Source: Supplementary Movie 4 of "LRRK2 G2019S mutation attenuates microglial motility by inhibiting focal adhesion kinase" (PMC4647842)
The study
The authors ask whether LRRK2, a kinase gene linked to Parkinson's disease, has a role in the movement of microglia, the brain's macrophages. They use microglia cultured from transgenic mice carrying LRRK2 G2019S, a mutation known to raise kinase activity. ADP, a signal released by damaged cells, is the stimulus.

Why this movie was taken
It is a drug test. G2019S microglia were pre-incubated for 30 min with DMSO (vehicle control) or 10 µM GW5074, a compound developed as a Raf-1 inhibitor that may also inhibit LRRK2 kinase, and then treated with ADP (100 µM in the paper's comparable experiments). Greyscale transmitted-light images, apparently phase contrast, with no fluorescent marker. Images were collected over 15 min; the general methods give a 20x objective and one image every 5 s. The first and last frames show different fields, so the two conditions probably play one after the other; these frames carry no label, so the order (perhaps DMSO first) is unsure. No clock or scale bar is visible in them.

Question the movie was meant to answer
Do the cell edges and cell bodies of G2019S microglia behave differently after ADP with GW5074 than with DMSO, and if so, how?

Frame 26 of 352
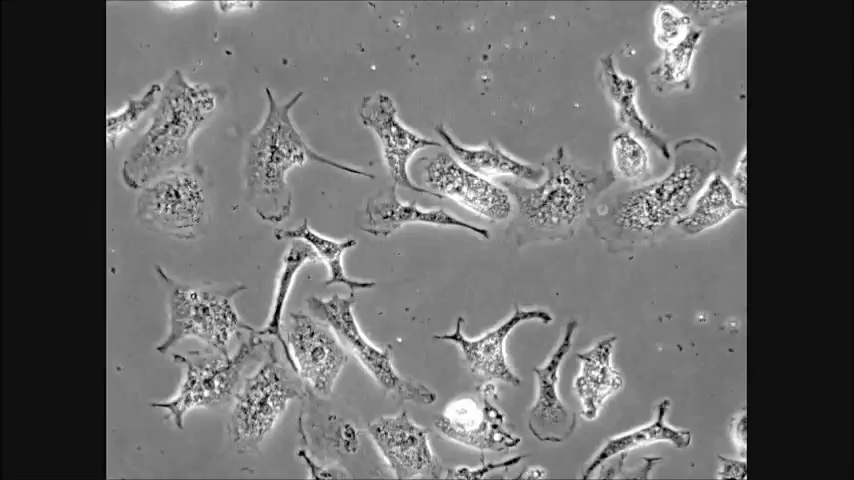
These are cultured microglia, the brain's macrophages, carrying LRRK2 G2019S, which raises kinase activity; the clip's opening title names them as the DMSO controls. Microglia normally detect ADP leaking from damaged cells, chiefly through the Gi-coupled receptor P2Y12. In other work, this signal needs PI3K (PMC7769883) and probably reaches Rac, which drives branched actin assembly so that the membrane ruffles and lamellipodia extend; adhesion turnover and myosin contraction then let the body follow. The experiment asks whether GW5074 changes that response in mutant cells, so these cells set the baseline. Because GW5074 was developed against Raf-1, any effect would not by itself prove that LRRK2 is responsible.

The population is attached and mixed in shape. Some microglia lie flat, with thin, organelle-poor lamellae around granular bodies probably rich in vesicles and lysosomes; others are narrow or branched, with tapering processes. One elongated cell is strongly polarized, with a narrow process at one end and a broad fan at the other, rimmed by a dark arc that is probably a thickened or folded, actin-rich edge. A similar arc borders a large spread cell in the upper group. A few rounded, phase-bright cells are probably poorly attached or dying. So some cells already have protrusive-looking edges, but one frame cannot show whether these are advancing or whether ADP has been added.

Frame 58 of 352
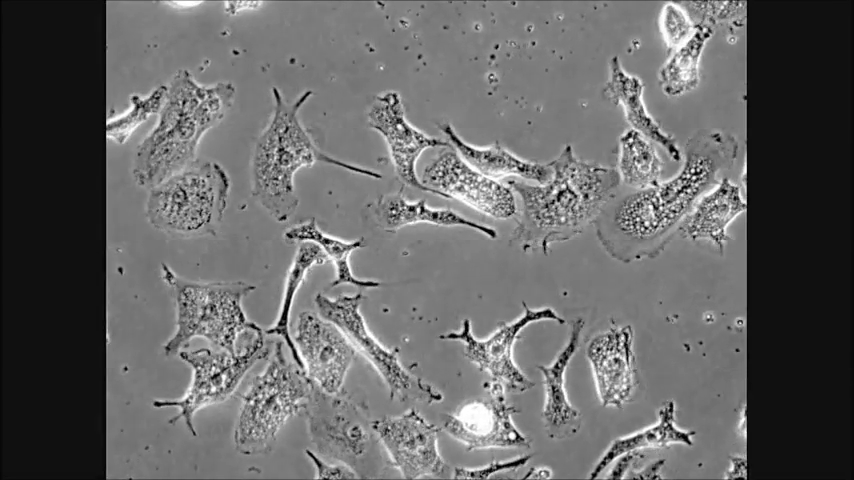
Many microglia are now remodelling their edges at once, with little movement of their bodies. Dark folds build up in several separated cells: first, midway through the interval, beside the small round cell in the left group, then along the free margin of the star-shaped spread cell and down one side of the compact cell near the fan-shaped one. These are probably ruffles, where Rac-driven actin lifts membrane that has not stuck to the substrate. The large cell in the upper group instead broadens its lamella at both ends; its lower sheet advances, and its upper dark arc breaks up into a flatter sheet.

The near-synchrony suits a stimulus reaching all cells through the medium, probably ADP. The light dips slightly about 50 s into the clip, as when a dish is handled or medium is added, so ADP probably arrived then, a minute or two before the strongest folds; flow could still contribute. The response is not uniformly protrusive: the polarized cell's fan shrinks and loses its rim, so that arc did not mark a steadily advancing front. The compact cell loses its lobes and flattens, so it is viable and attached.

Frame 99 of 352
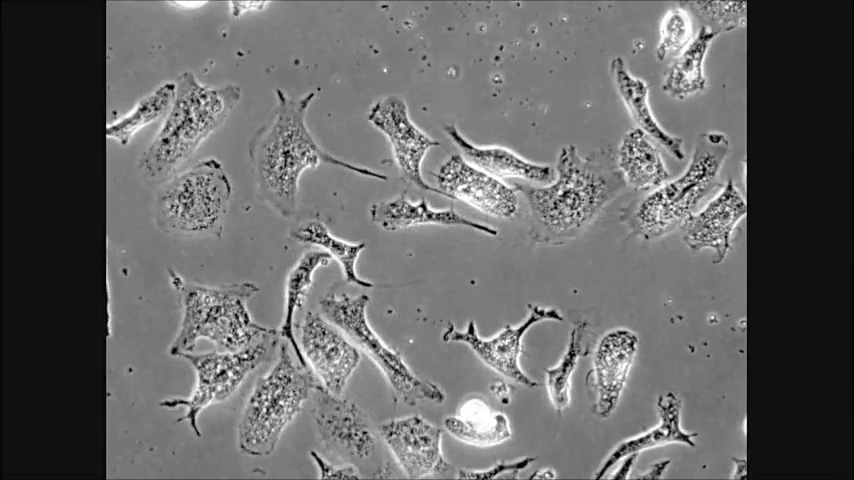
The microglia keep ruffling at a high, nearly constant level through most of this interval, and only ease off at its end; they change shape more than they travel. The compact cell shows the sequence best: its side fold fades, it throws up ruffles across a broadened upper end while its lower end narrows into a tail, and by the end it has drawn in to a smooth oval with only a thin side flap. Its body shifts toward the ruffled end by about a nucleus diameter, so this front-and-tail polarity moved it a little before it broke down.

Protrusion and retraction are also unequal between cells. The large upper-group cell pulls in its lower lamella, leaving faint strands that are probably retraction fibres still stuck down, so its earlier broadening did not last; its upper end narrows and curls. The star-shaped cell loses the dark folds on its lower margin, keeps a thin, smooth-edged sheet there, and starts ruffling on its opposite, upper margin. The polarized cell's fan disappears altogether and that end of the cell begins to withdraw.

If ADP caused the burst, receptor desensitization or ADP breakdown could explain its easing; uniform ADP would also give no direction to follow.

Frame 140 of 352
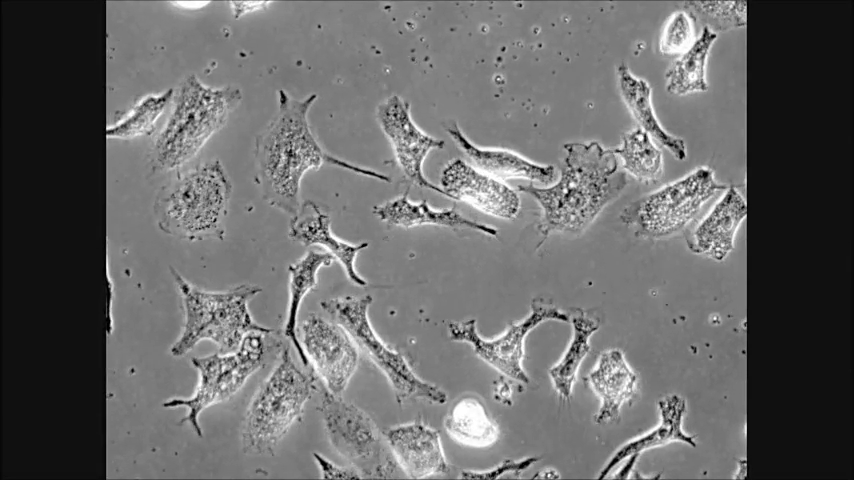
The microglia keep remodelling, but at a lower level, and ruffling is now staggered between cells. The star-shaped cell raises scalloped, dark folds along its upper margin while its lower sheet begins to draw in, leaving strands stuck down, so its protrusion has moved to the opposite side. Its large neighbour pulls in its upper end to a dark knob, having already lost its lower lamella. The compact cell's smooth outline gives way to short knobs along its flanks and a stubby foot below as its upper end withdraws. Actin is probably pushing at several competing sites, giving shape change without a stable front.

The narrow cell beside it, the one that began with a broad fan, has reversed its polarity: the end that carried the fan is drawn up, leaving fine, probably retraction, fibres, while the formerly narrow end spreads a ruffled lamella. Its body shifts slightly toward the new front. A branched cell's arm also grows a small lamella and meets it; whether that contact is guided or accidental is unclear.

In the lower left group, small dark-rimmed bright vesicles gather at one end of a branched cell. They could be macropinosomes formed from ruffles, though uptake is not resolved.

The bright cell near the bottom loses its flat crescent and becomes rounder, either by detaching or because an overlapping cell has rounded up.

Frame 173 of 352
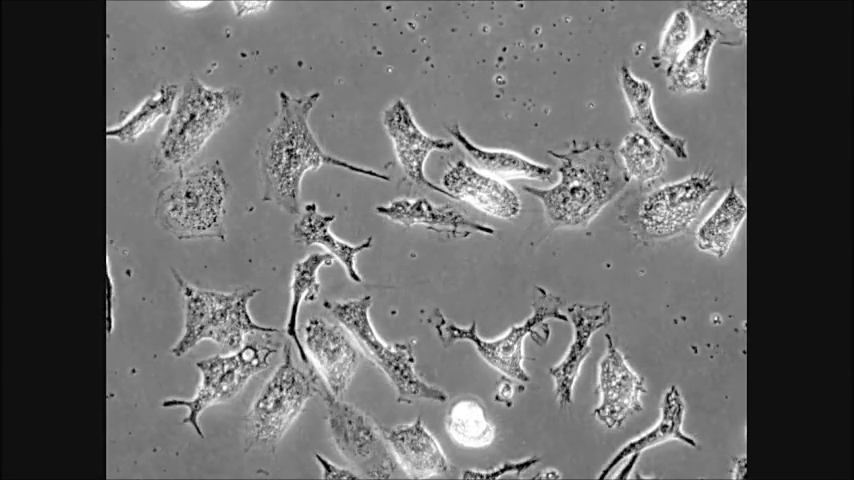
The microglia are at their least active so far but still make ruffles in separate places, and advancing edges remain poorly coupled to movement of the whole cell. The narrow cell spreads its upper lamella into a broad, folded front, but its lower end stays anchored, so the cell lengthens and its earlier slight shift does not continue. The branched cell keeps a fan on its arm, then late in the interval raises a separate curled sheet on the inner side of the bend. Rac-driven actin is probably active at both sites, so protrusion is not confined to one front.

The compact cell comes closer to polarizing: its foot merges into a broader lower body while a thin process lengthens from the opposite end. The star-shaped cell folds its upper margin inward as its lower sheet goes on withdrawing, and its body edges a short way toward the ruffled side. Its large right-hand neighbour leaves probable retraction fibres where its upper end has withdrawn.

In the lower left group, the clustered vesicles of the branched cell merge into one large, phase-bright vacuole with a smaller one beside it, as expected if macropinosomes or other endosomes fuse.

The bright cell at the upper right elongates and puts out a ruffled foot, so it is viable, not dying.

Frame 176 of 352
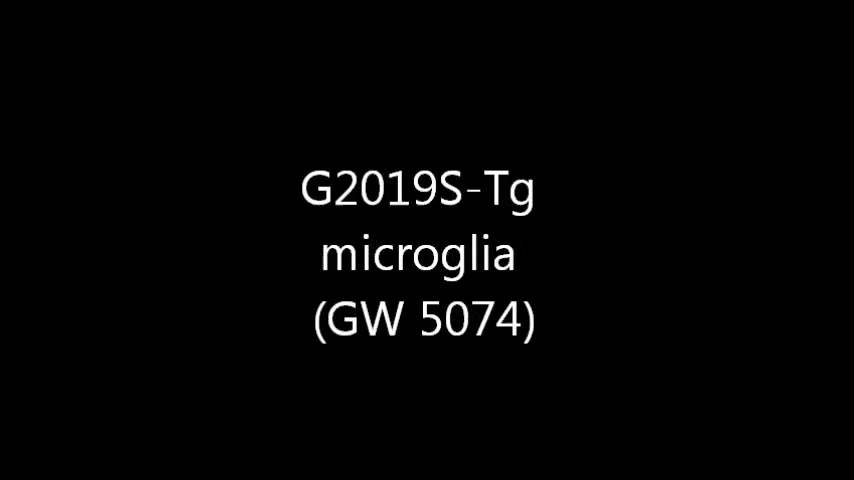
No cell behaviour is visible here; the title card announces GW5074-treated G2019S microglia, so the DMSO control cells end and the drug-treated cells come next. The controls' ruffling, retraction and repeated reshaping therefore show what mutant microglia do without the inhibitor. That baseline is restless but poorly directed: edges kept protruding at competing sites, early lamellae were lost, and most bodies stayed anchored.

The next cells are a different population, so the useful comparison is how many ruffle, how long protrusions last, and whether bodies travel. If GW5074 blocks a step from P2Y12 to Rac and actin, ruffling should weaken; if it instead relieves a brake on adhesion turnover, perhaps one imposed by overactive LRRK2, protrusions should become steadier and pull bodies along. Either result could also come from Raf-1 or another target, and starting shapes may differ between the fields.

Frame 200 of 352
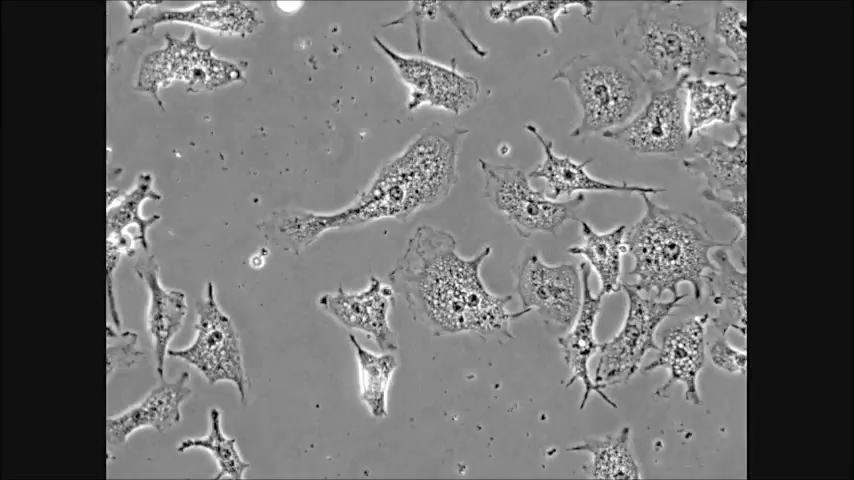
The GW5074-treated G2019S microglia are attached and well spread, so pre-incubation with the drug has not obviously poisoned them or stripped them from the substrate. A single frame shows only their shapes; ADP addition is not marked, so I can't say whether they have responded.

Many cells have edges that curve inward between pointed, dark-tipped corners, as expected where contractile actin pulls on a margin pinned at a few adhesions. The large elongated cell near the centre is polarized, with a broad body and thin margin at one end and a long tail ending in a small spread foot at the other. The spread cell below it has a broad, wrinkled lamella on one side, so the inhibitor has not abolished sheet-like protrusions. Thick ruffle-like arcs are scarce, but the DMSO cells also began with few. Bright vesicles crowd many bodies, possibly macropinosomes, lysosomes or lipid droplets. These two cells will best test whether polarity becomes travel.

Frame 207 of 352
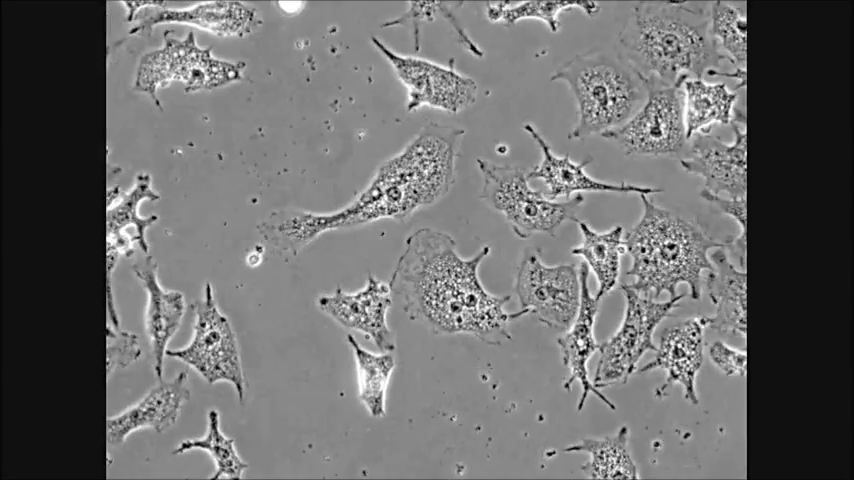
The GW5074-treated microglia hold nearly still over this short interval, roughly 40 s if the clip spans about 15 min. The one local change is in the spread cell below the elongated one: its wrinkled lamella looks smoother, and a darker, continuous rim now runs along its outer margin while the body stays put. Actin is probably remodelling that sheet, either flattening its folds or gathering membrane at the edge. The whole image also becomes slightly sharper, which could strengthen the rim, so I would not yet call it a new ruffle.

The elongated cell keeps its broad margin and anchored tail without advancing, so its polarity is not producing travel so far. The clustered cells likewise keep their concave edges and pinned corners, which suggests that adhesion and tension are balanced. Nothing in the interval marks the arrival of ADP, so these cells may not have been stimulated yet. This quiet start therefore doesn't show that GW5074 suppresses ruffling; the DMSO cells also began with only modest, local changes.

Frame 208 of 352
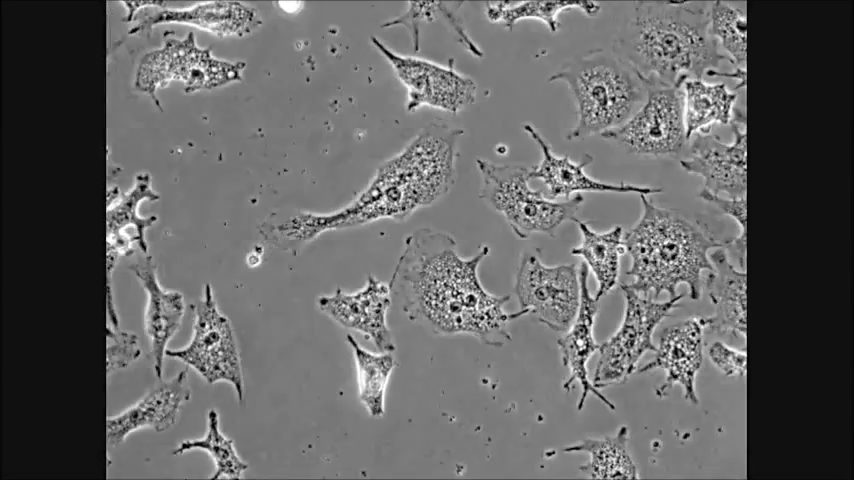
The GW5074-treated microglia keep their shapes over this single step of about 6 s, but the whole field darkens abruptly by roughly 8%. The cells did not cause this; it suits the dish being handled, and comes about 50 s into the clip, so this is probably close to when ADP was added. Even in the left-hand group, the triangular cell keeps its three pinned corners and concave margins, and its narrow neighbour keeps its tapered ends, so adhesions are still holding against tension in the cell edge.

In other cells, lamellipodia usually advance by micrometres per minute at most, so a step this short allows only a fraction of a micrometre of growth, close to what this image can resolve. This stillness therefore says nothing about whether GW5074 blocks the ADP response. The spread cell's lamella and the elongated cell's broad end also hold their outlines, with no new ruffle or advance to show that either cell has begun to respond.

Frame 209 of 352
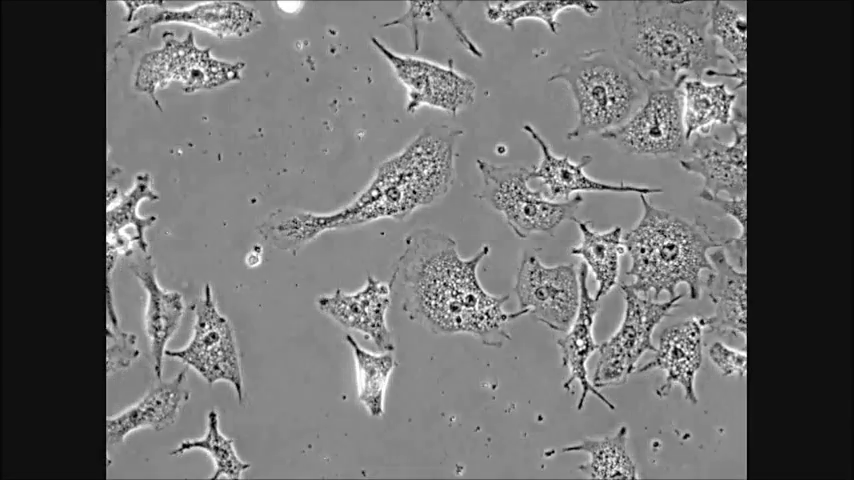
The GW5074-treated microglia again show no clear change of shape over this single step of about 6 s, while the light returns almost to its earlier level. In the left-hand group, the branched cell keeps its short, dark-tipped arms and the deep notch between them, while the narrow cell below keeps its frayed upper end and side lobe. Neither cell extends or releases a process, so their attachments are still holding.

The spread cell's lamella also stays in place, but its outer rim becomes fainter and less continuous without the edge moving. The image stays equally sharp, so focus alone is an unlikely cause; the rim may be a low fold of membrane that rises and settles again, although the changing light makes this uncertain. The elongated cell has not advanced either. If the dimming marks ADP addition, the cells have had only seconds to respond, too short a time to separate a blocked response from one that has not yet begun.

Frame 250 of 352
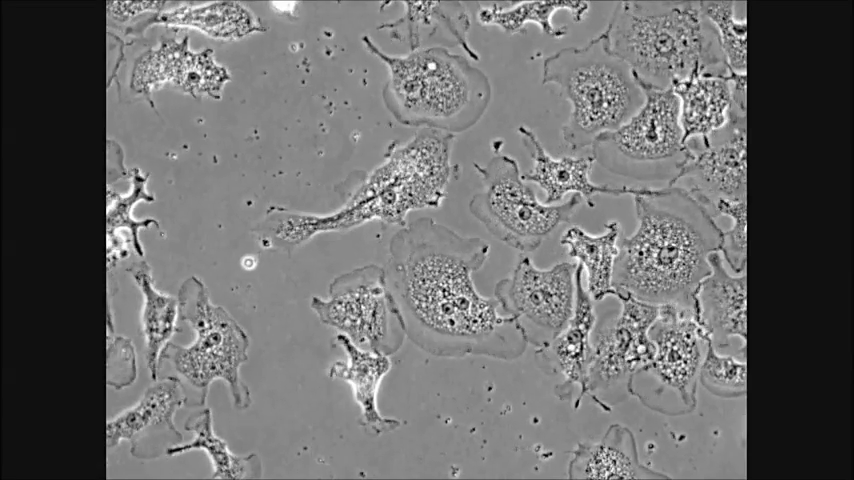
The GW5074-treated microglia now respond strongly: over about 4 min, most push out broad, thin lamellae while their granular bodies stay nearly in place. Dark ruffles appear first, thickening along the spread cell's upper margin within about a minute of the earlier dimming, then smooth sheets advance, fastest in the second half of the interval. Branched actin is probably pushing the membrane forward as new adhesions hold it flat, keeping organelles out of the sheet.

The sheets fill concave margins on the spread cell, the triangular cell and the large cell in the right cluster, so protrusion is overcoming edge tension. The upper central cell spreads a wide crescent opposite its anchored tail, a clear front without travel yet. The elongated cell gains only a small side lobe, and some narrow cells spread little.

The near-synchrony and the delay suggest ADP and make a complete block by GW5074 unlikely. These sheets look broader and smoother than the DMSO ruffles, perhaps because inhibition favours stable adhesion, though off-target effects or starting shape could contribute.

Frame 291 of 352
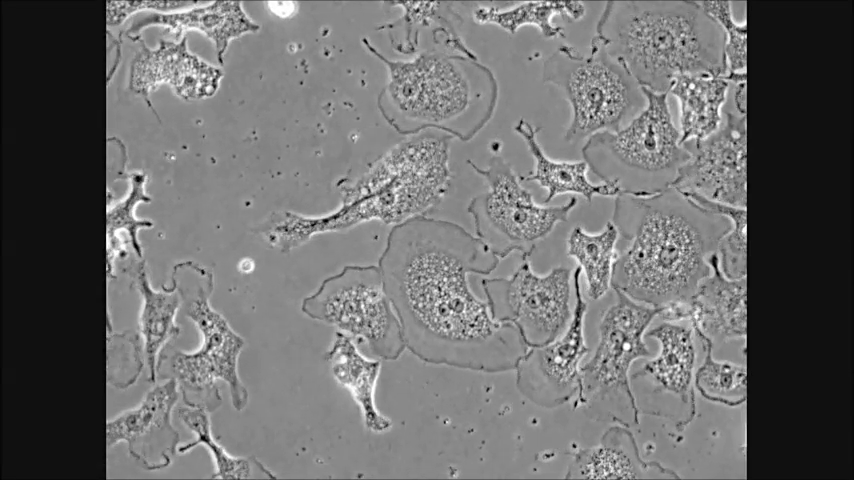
The GW5074-treated microglia keep the sheets they pushed out and enlarge many of them over about 4 min. This differs from the DMSO cells, whose lamellae often folded or withdrew. The spread cell's lower margin and its left neighbour's outer margin creep outward, and the upper central cell's crescent widens, more slowly than in the earlier surge. Actin is probably still advancing the membrane while adhesions hold what has been gained.

Most bodies and nuclei stay nearly in place, so this remains spreading more than migration; sheets pulling against several anchored sides may cancel out. In the right cluster, growing lamellae close the gaps between cells. The narrow cell there, at first slow to respond, is the exception: it opens a broad fan on one side, and its nucleus begins to slide toward that fan while its upper process thins.

The response is still uneven: the elongated cell loses its side lobe without advancing, and the small cell below the spread cell's left neighbour narrows. GW5074 is therefore compatible with sustained protrusion, but its target remains unresolved.

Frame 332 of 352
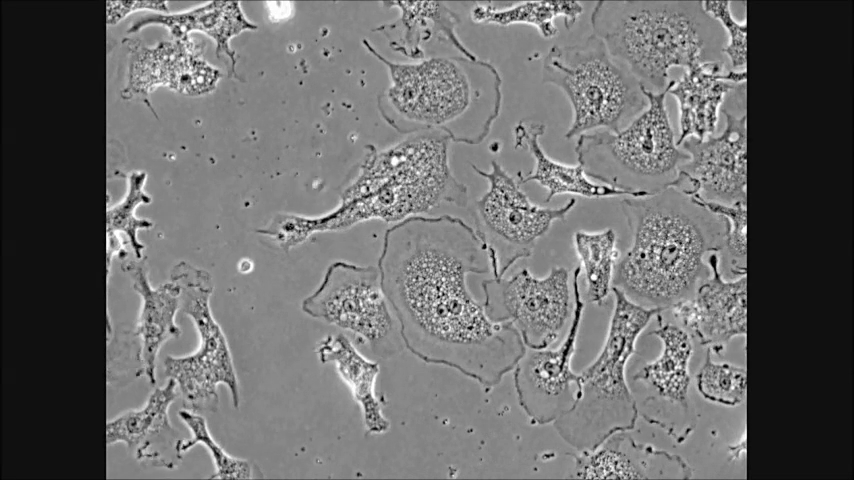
The GW5074-treated microglia shift from spreading to holding and reshaping their sheets. The spread cell and the upper central cell keep almost all their lamellae, but outward growth slows and largely stops, and their smooth margins turn wavier and darker; some of the darkening comes from sharper focus. The left neighbour's upper rim also thickens. Edge membrane is probably lifting or folding back as protrusion meets tension, so the inhibitor has not abolished ruffle-like activity, and the contrast with the DMSO cells is less clear-cut than my last note implied.

In the right cluster, one cell now turns polarity into movement: the narrow cell's nucleus and granular body slide about a further nucleus diameter into its fan, and its upper process is drawn out into a thin, anchored tail. Its neighbour pushes a broad sheet downward while its flank withdraws, opening a gap between the two. The branched cell in the left-hand group draws in at its flanks. The thin branched cell near the right cluster makes a small ruffled fan at one end, and two bright vesicles appear in its opposite process and persist, possibly macropinosomes. For most cells, sustained spreading under GW5074 has still not become migration.

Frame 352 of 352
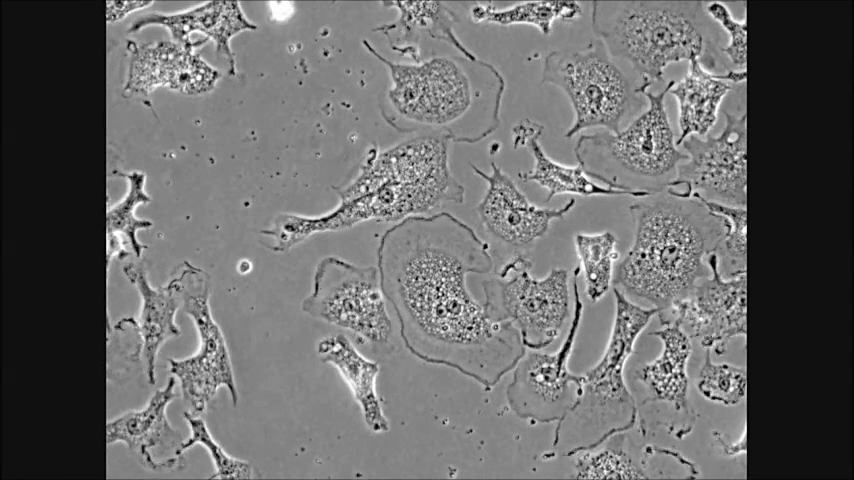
The GW5074-treated microglia hold most of their spread area over the last 2 min or so, while activity narrows to local ruffling and folding. The spread cell and the upper central crescent keep their sheets with bodies in place, so adhesions probably still resist edge tension. Elsewhere, lamellae give way: the thin sheet between the spread cell's right neighbour and the cell above collapses into a small curled ruffle, and the small cell below the left neighbour becomes narrower and smoother. In the thin branched cell's process, the two bright vesicles fuse into one, as endosomes or macropinosomes can. Beside that process, a hooked fold gradually curls into a nearly closed ring; it could be a macropinocytic cup, though uptake is not resolved.

Overall, mutant DMSO cells ruffled and withdrew at competing sites, whereas with GW5074 many made broader, longer-lasting sheets. Clear travel remained rare: the narrow cell in the right cluster carried its body into its fan, with its tail still anchored, while most bodies barely moved. Weaker LRRK2 restraint on adhesion or actin could explain the steadier sheets, but so could Raf-1 inhibition, and one field per condition cannot exclude starting differences.

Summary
Microglia sense ADP chiefly through P2Y12; in other work, this signal needs PI3K (PMC7769883) and probably uses Rac and branched actin to push membrane outward. Adhesions must then hold the new edge, and myosin must pull the body after it. Times assume about 6 s per frame (15 min per clip), counted from each clip's first image. In both clips the light dips about 50 s in (frames 34 and 208), as in the same paper's other ADP movies, which probably marks ADP addition. The DMSO cells, named by the opening title, ruffled almost together by 2–3 min (frames 47–58), kept this up until about 7 min (frame 94), then grew less active and less synchronous. Many lamellae folded or withdrew, some leaving probable retraction fibres, and bodies stayed largely anchored. The GW5074 cells were quiet at first, ruffled by about 1.5 min (frame 214), and by 5 min (frame 250) many had pushed out broad, thin sheets that filled concave margins. Many sheets held or grew until about 10–11 min (frames 300–310), then edges thickened, folded or locally collapsed. Protrusion was therefore sustained for longer with GW5074, with clear body movement in few cells.

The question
The movie answers this partly. Cell edges differ: between frames 26 and 174, the DMSO cells ruffled and several lost lamella, including the polarized cell's fan and the large upper cell's sheets. With GW5074, many cells gained wide lamellae between frames 214 and 250, and the spread cell and upper central cell kept theirs to frame 352. Bodies differ less: most shifted by no more than about half a nucleus diameter in either condition. One narrow GW5074 cell carried its nucleus about two diameters into its fan (frames 264–352), whereas the compact DMSO cell moved about one diameter and went back. That is too few for a claim about migration. Ruffling persisted with GW5074, and some narrow cells responded weakly. Supplementary Movie 3 helps with the target: the LRRK2 inhibitor GSK2578215A also let mutant cells spread smooth crescents, while its DMSO cells ruffled and shrank. This makes LRRK2 a likelier target here, but Raf-1 is not excluded, and each condition has one field with different starting shapes.

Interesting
First, starting shape may set the response. With GW5074, flat cells made the largest sheets while several narrow or branched cells spread little or late. They may differ in adhesion, tension or P2Y12 level. I am moderately sure of the pattern, with exceptions. Plotting area gain against starting shape, then staining P2Y12 and paxillin, would test it.

Second, broad spreading may work against travel. The spread cell's sheet extended around much of its margin while its body stayed nearly put, perhaps because opposing tractions cancelled; the narrow cell with a one-sided fan moved its body furthest. I am fairly sure of both behaviours, not the cause. Traction force microscopy and an ADP gradient, instead of uniform ADP, would test it.

Third, ruffling may feed macropinocytosis in both conditions. In the DMSO clip, vesicles in a lower-left branched cell merged into one large vacuole (frames 109–157); with GW5074, two vesicles in the thin branched cell's process fused (frames 332–346), and a hooked fold beside it curled into a ring. I am fairly sure of the fusions, not of uptake. Fluorescent dextran, with and without the macropinocytosis inhibitor EIPA, would test it.

